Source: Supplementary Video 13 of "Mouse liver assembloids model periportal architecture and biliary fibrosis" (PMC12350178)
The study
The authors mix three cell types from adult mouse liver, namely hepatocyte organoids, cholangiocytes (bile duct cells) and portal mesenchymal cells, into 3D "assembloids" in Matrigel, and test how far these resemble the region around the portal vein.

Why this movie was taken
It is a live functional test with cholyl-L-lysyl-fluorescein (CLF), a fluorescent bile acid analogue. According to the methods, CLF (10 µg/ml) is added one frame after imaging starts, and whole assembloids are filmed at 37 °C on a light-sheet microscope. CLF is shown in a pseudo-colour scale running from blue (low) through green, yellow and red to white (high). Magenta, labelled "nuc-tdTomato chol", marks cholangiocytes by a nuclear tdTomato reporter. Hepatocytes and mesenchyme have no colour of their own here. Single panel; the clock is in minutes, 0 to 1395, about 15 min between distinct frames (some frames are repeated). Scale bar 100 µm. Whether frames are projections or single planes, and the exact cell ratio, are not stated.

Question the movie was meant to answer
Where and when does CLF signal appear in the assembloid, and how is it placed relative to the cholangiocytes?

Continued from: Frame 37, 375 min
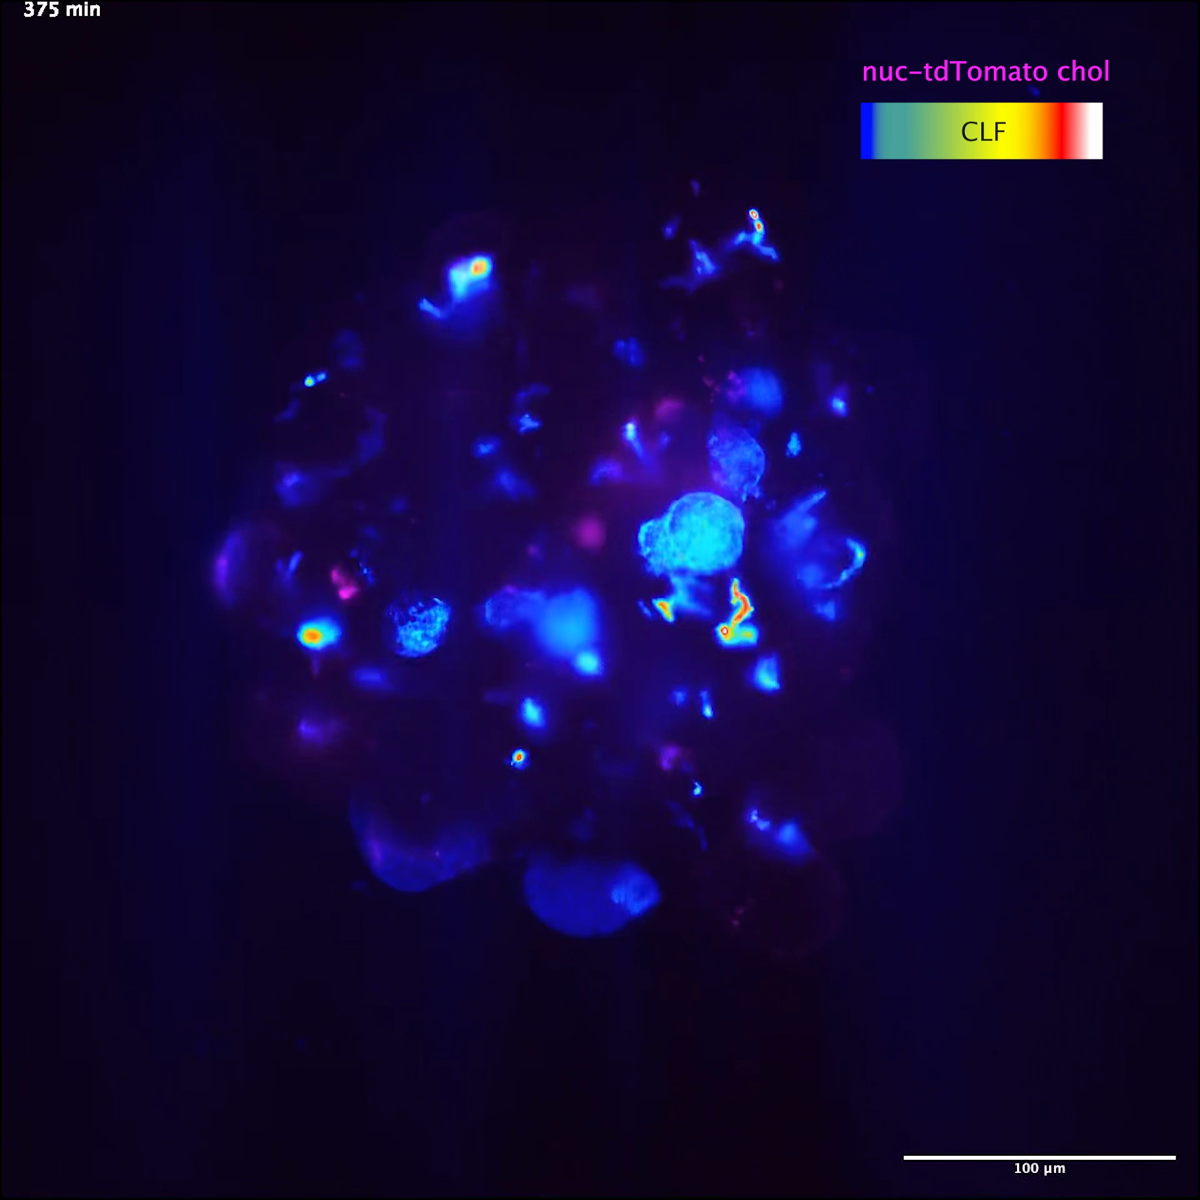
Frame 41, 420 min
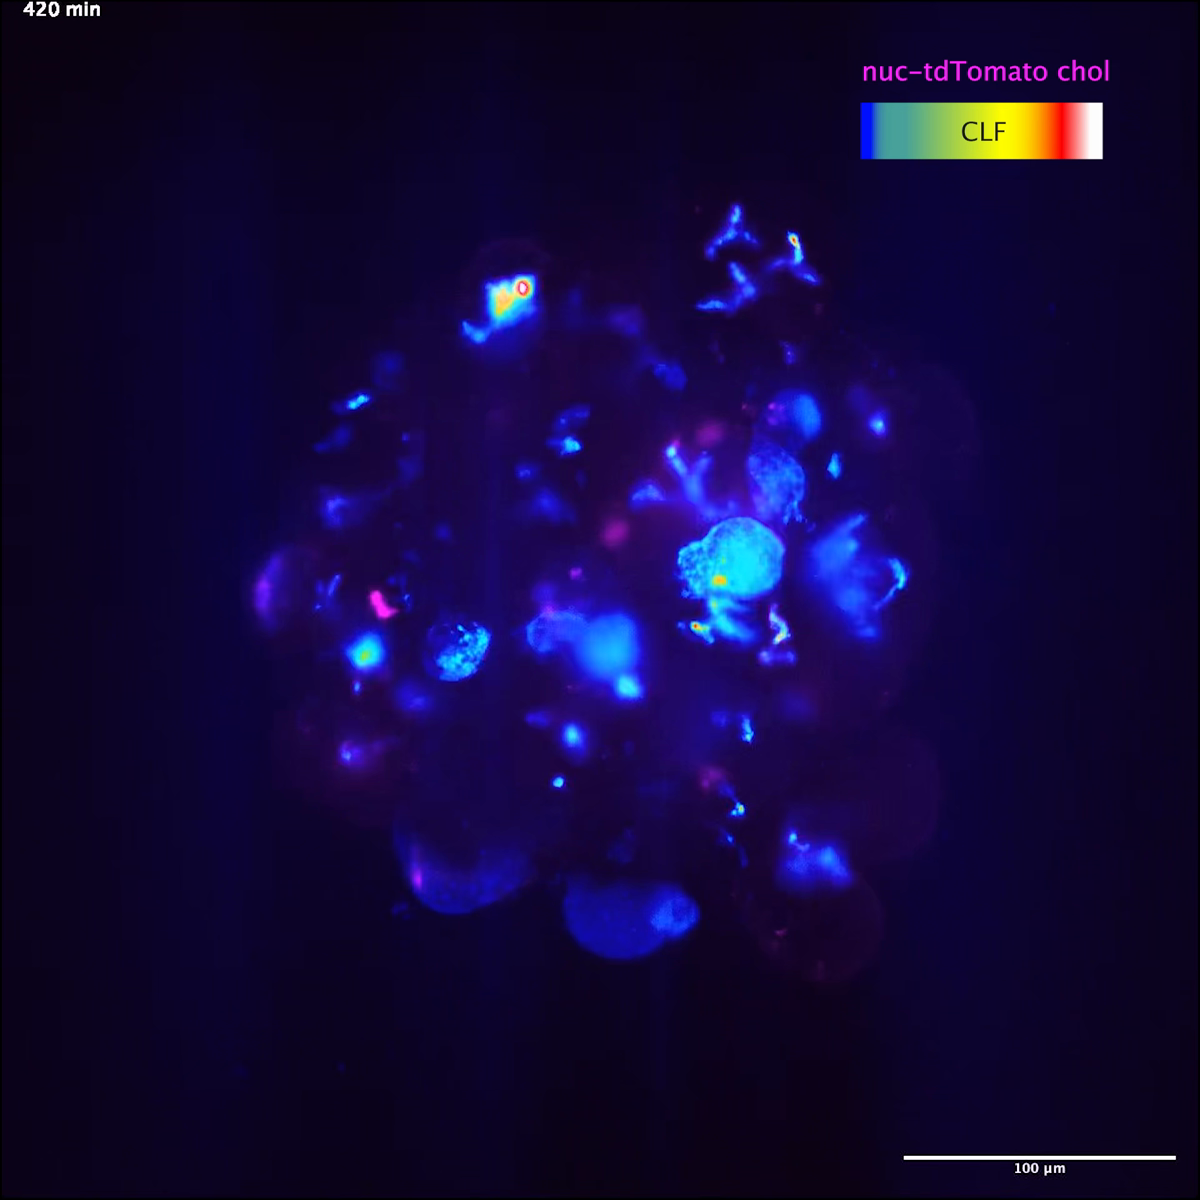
Bile acid is probably being redistributed among small sealed lumens, with no rise across the whole assembloid. The bent canaliculus-like structure loses much of its CLF between 390 and 420 min, while a hot spot forms where the granular body meets the structure beneath it, detectable at 390 min and stronger at 420 min. Canalicular contraction or leakage could empty the first, but the granular body barely changes and no CLF-filled link joins the two, so transfer between them is unproven. Fading also exposes tdTomato-channel signal along the bent structure, perhaps cholangiocyte material, autofluorescence or bleed-through.

The two-lobed edge structure brightens steadily, consistent with export into a closed lumen, and the nearby branched network shows another arm. Among the cholangiocytes, the thin CLF branch becomes a clearer fork between tdTomato nuclei, strengthening the case for close contact but not for delivery.

The assembloid is still drifting, so depth shifts may contribute. If the junction hot spot is the one lost at 120 min, its return favours a lasting compartment moving through focus.

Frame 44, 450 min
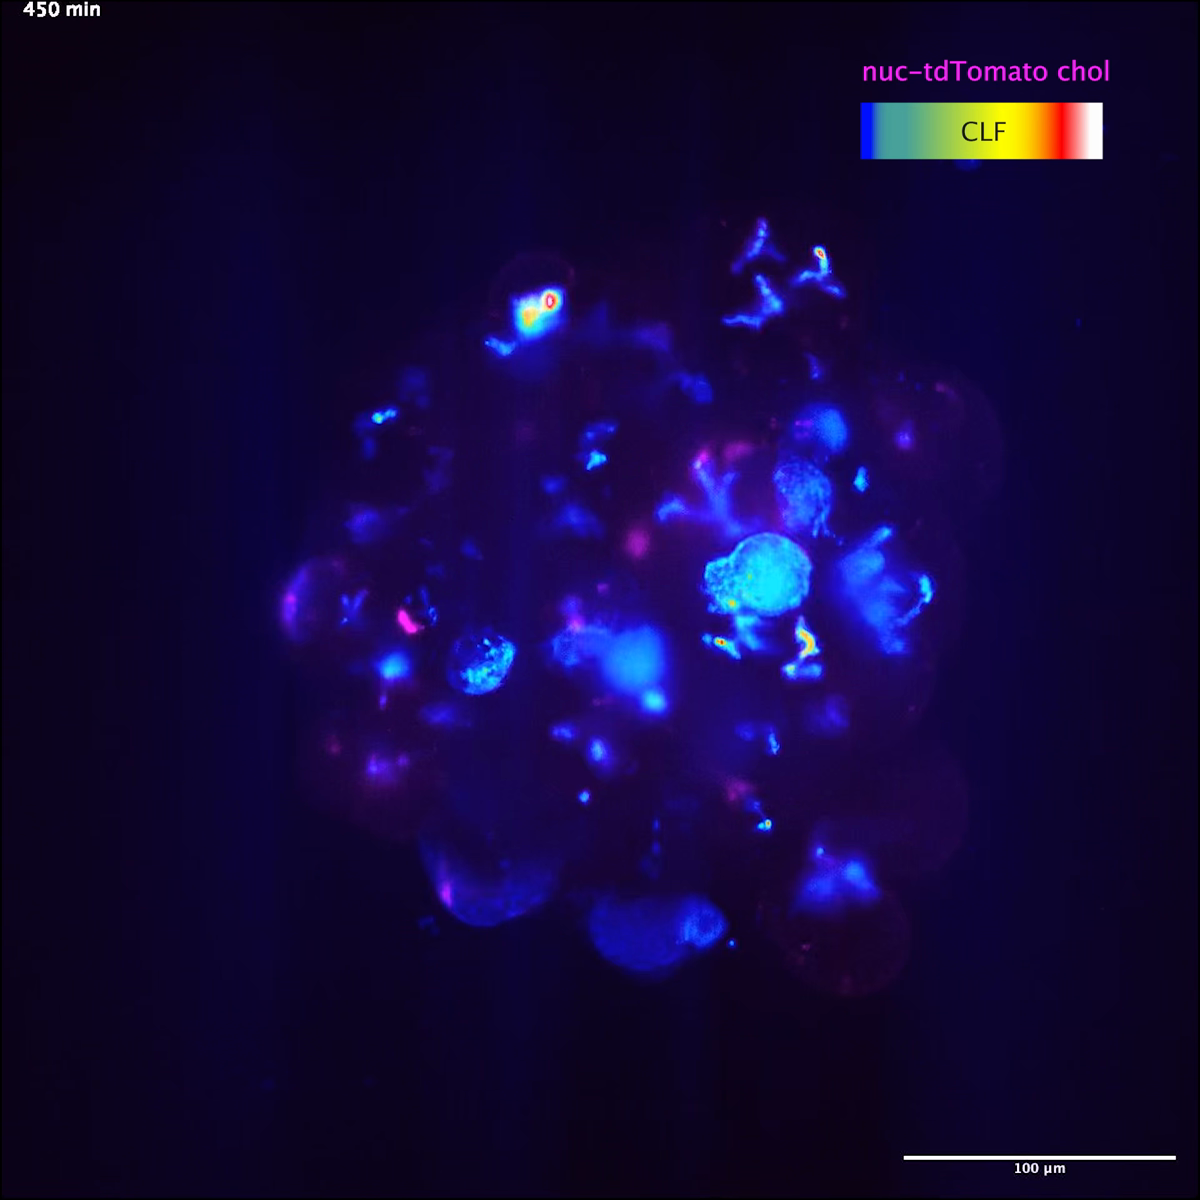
The bent canaliculus-like structure below the granular body regains strong CLF in two steps, by 435 and then 450 min, while the hot spot at the granular body's junction shrinks and fades. This reverses the previous half hour. Hepatocytes could be refilling a canaliculus that had contracted or leaked, since export continues while dye remains available. However, the assembloid moves about 10 µm sideways, and some tdTomato signals sharpen or appear near the far edge, so a change in depth could produce the same seesaw.

My 420 min reading of bile acid redistribution is therefore weaker: the pattern reverses without any visible link carrying CLF between the two sites. A separate compact spot beside the isolated tdTomato body also dims, mostly by 435 min.

The granular body and two-lobed edge structure hold their CLF, as expected for well-sealed or slowly exchanging compartments. Among the cholangiocytes, the fork persists, with tdTomato signal now clearer at its tip; contact looks stable, but there is no sign of delivery into a duct lumen.

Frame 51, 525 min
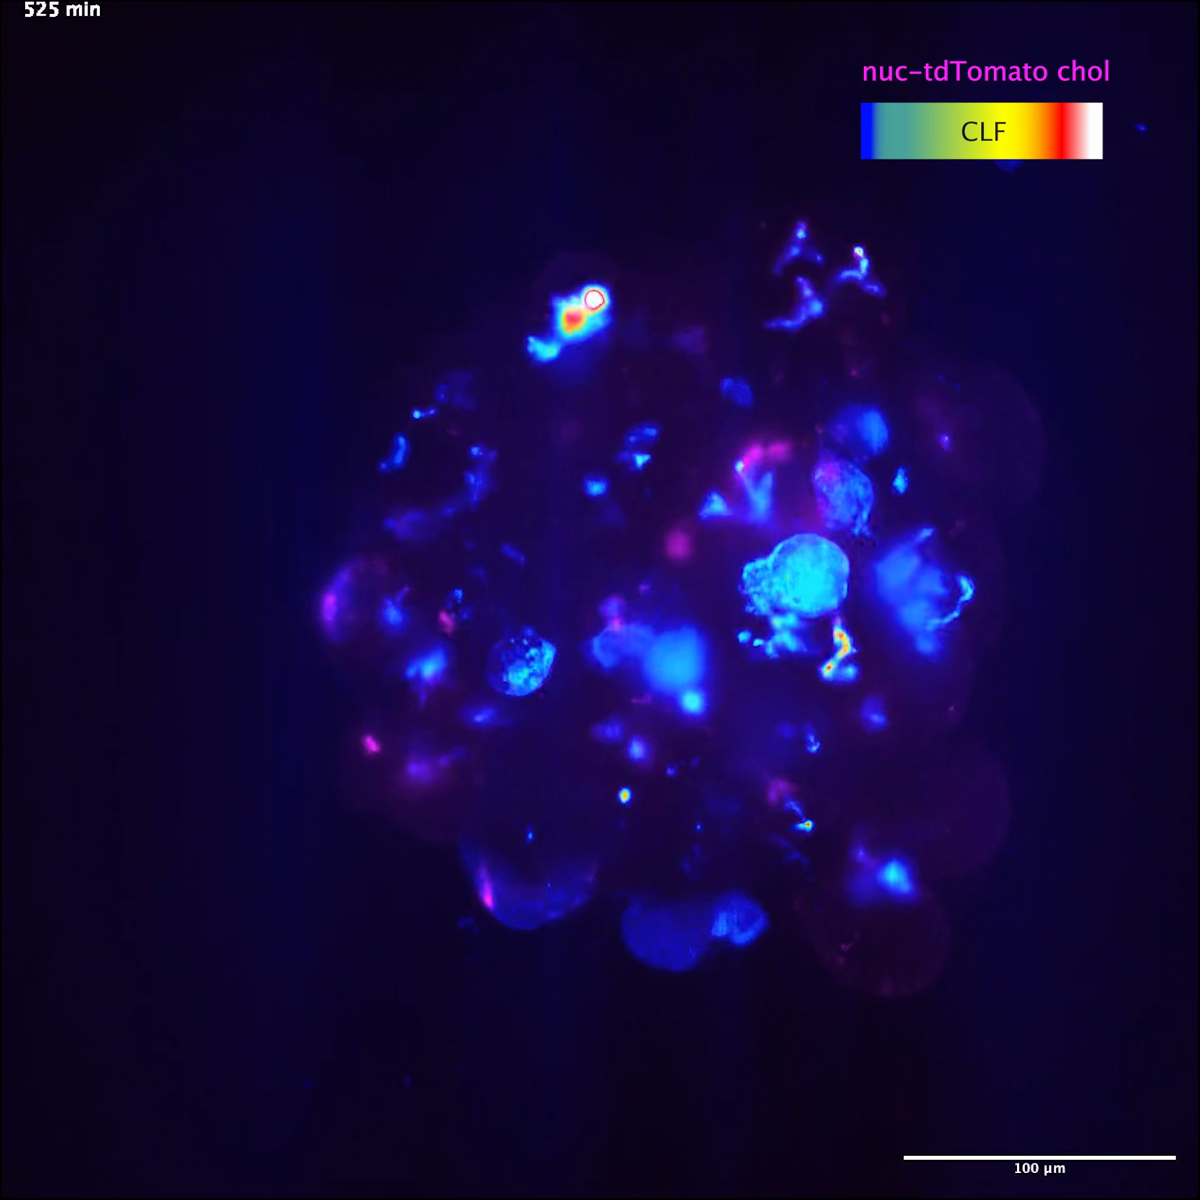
Hepatocytes around the granular body are probably emptying and refilling small lumens while export continues. The bent canaliculus-like structure is still bright at 465 min, loses most of its CLF by 480 min, stays dim at 495 min, and is bright again by 510 min. While it is dim, a tdTomato-channel trace keeps the same bent shape and neighbouring structures stay recognisable, so real loss by contraction or leakage now seems more likely than I allowed at 450 min. That persistence also argues against my bleed-through suggestion. The neighbouring branch keeps a hot spot through the dip and loses it only by 525 min, so simple exchange between them remains unproven.

The two-lobed edge structure gains CLF fairly steadily, as expected if little escapes from a sealed lumen, although depth could contribute: branches appear at the far edge as the isolated tdTomato body fades. Among the cholangiocytes, the fork persists, its tip touching stronger tdTomato signal, but no lumen visibly fills.

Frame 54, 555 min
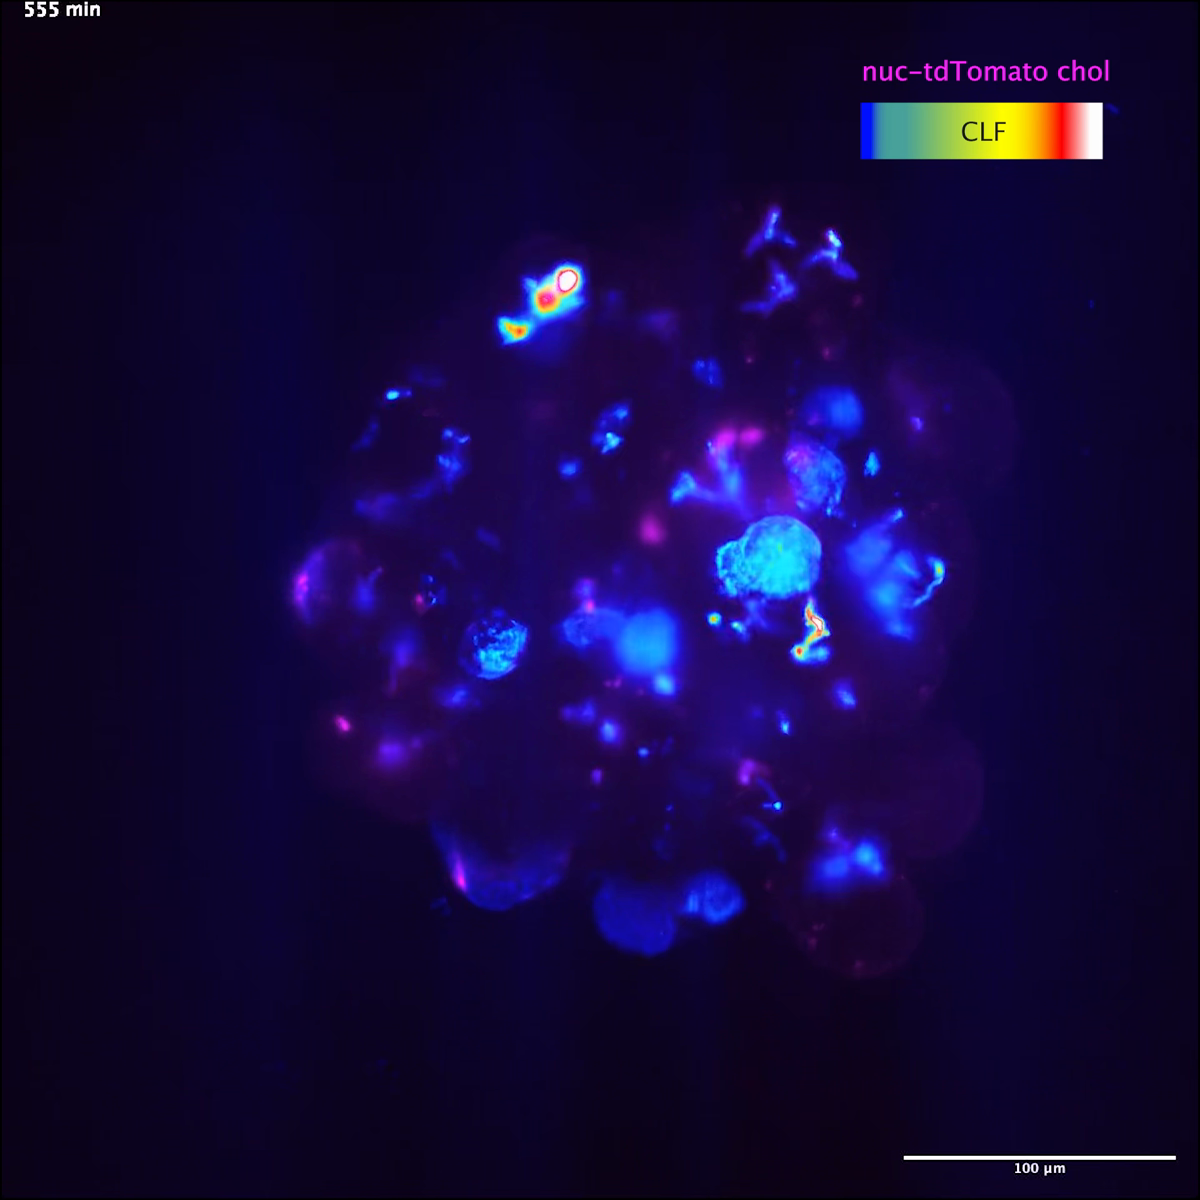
Hepatocyte lumens that lie side by side are behaving independently. Below the granular body, the bent canaliculus-like structure keeps gaining CLF after its 510 min refill and reaches the top of the scale by 540 min. In the same step the neighbouring branch loses most of its signal, leaving one compact bright spot and faint remnants. The branch could have contracted and pushed bile acid into the bent lumen, or leaked, but no CLF-filled link is visible between them.

At the assembloid's edge, the small arm of the two-lobed structure rises sharply by 540 min and then holds. Dye may be spreading into it from the fuller lobes through a connected lumen; any loss from the saturated core would be hidden. These shifts share one 15-minute step with the disappearance of a distant hot spot, so a change in depth may contribute.

Among the cholangiocytes, the fork persists beside tdTomato nuclei but loses its bright tip, giving no sign of progressive delivery.

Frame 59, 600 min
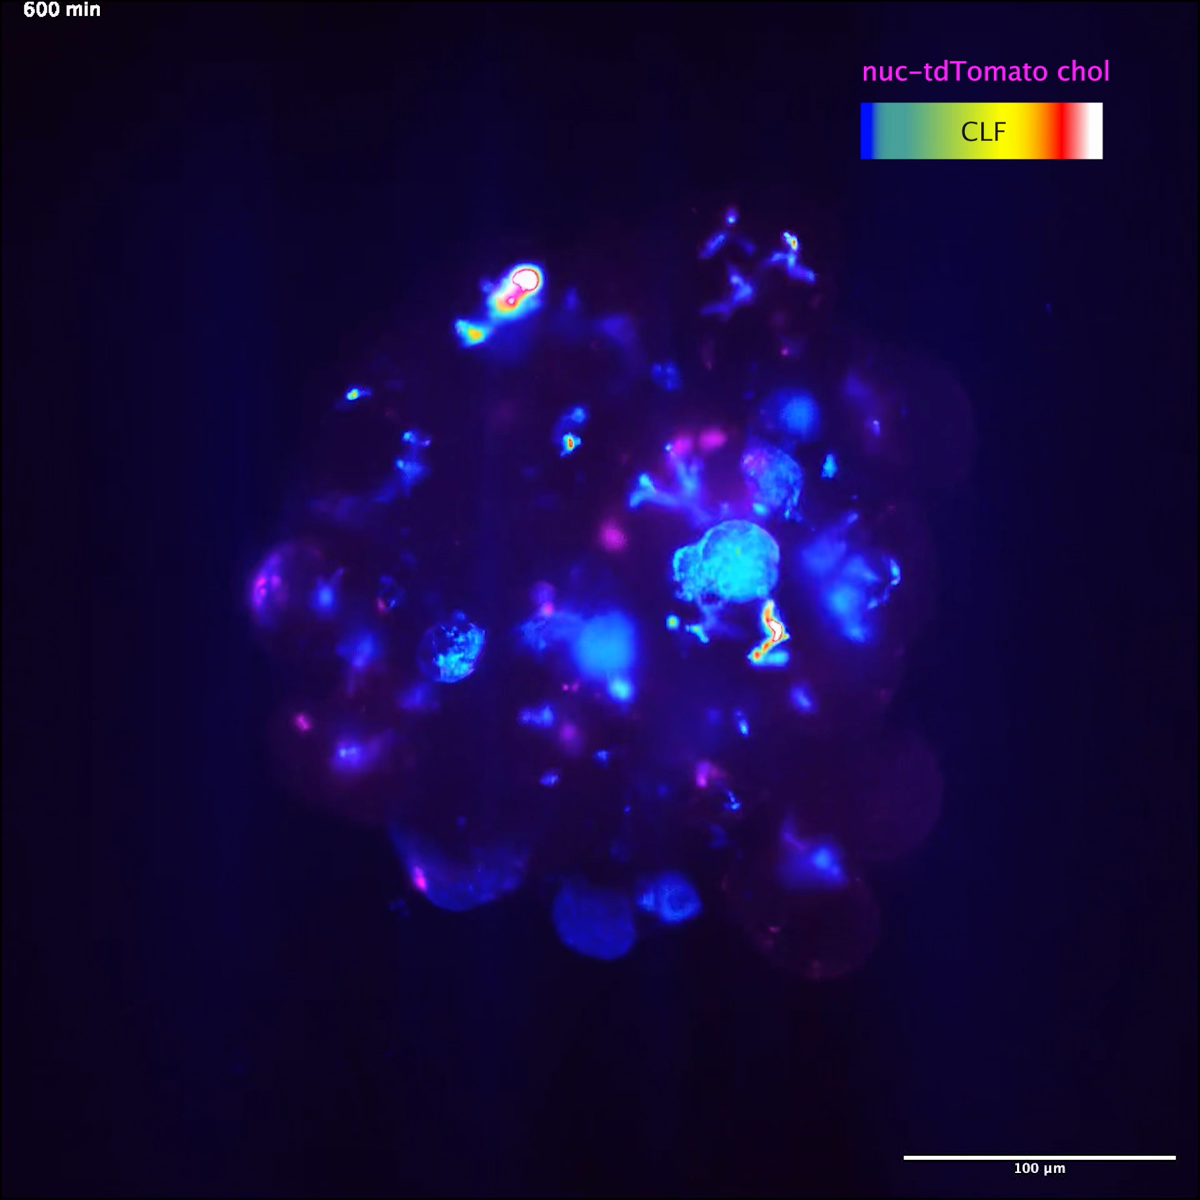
Hepatocytes probably still export CLF into well-sealed lumens, since the fullest ones gain further about ten hours into the recording. In the two-lobed edge structure, the second lobe reaches the top of the scale by 570 min and the whole structure peaks at about 585 min; by 600 min a narrow neck of strong signal joins the lobes. This suggests one shared lumen, though glare or a small depth change could bridge two separate ones. By then the second lobe's saturated core has shrunk a little and the small arm is dimming, which weakens my 555 min idea that the arm was filling from the lobes and hints that filling has stopped.

The bent canaliculus-like structure stays full and its saturated stretch lengthens, with no repeat of the 480 min emptying. The neighbouring branch recovers faintly without draining it, so exchange between them remains unsupported. A small structure elsewhere gains a lasting hot spot by 570 min, probably local export or concentration.

Among the cholangiocytes, the fork and adjacent granular patch scarcely change as the assembloid drifts steadily: contact persists, with no clear build-up of delivered CLF.

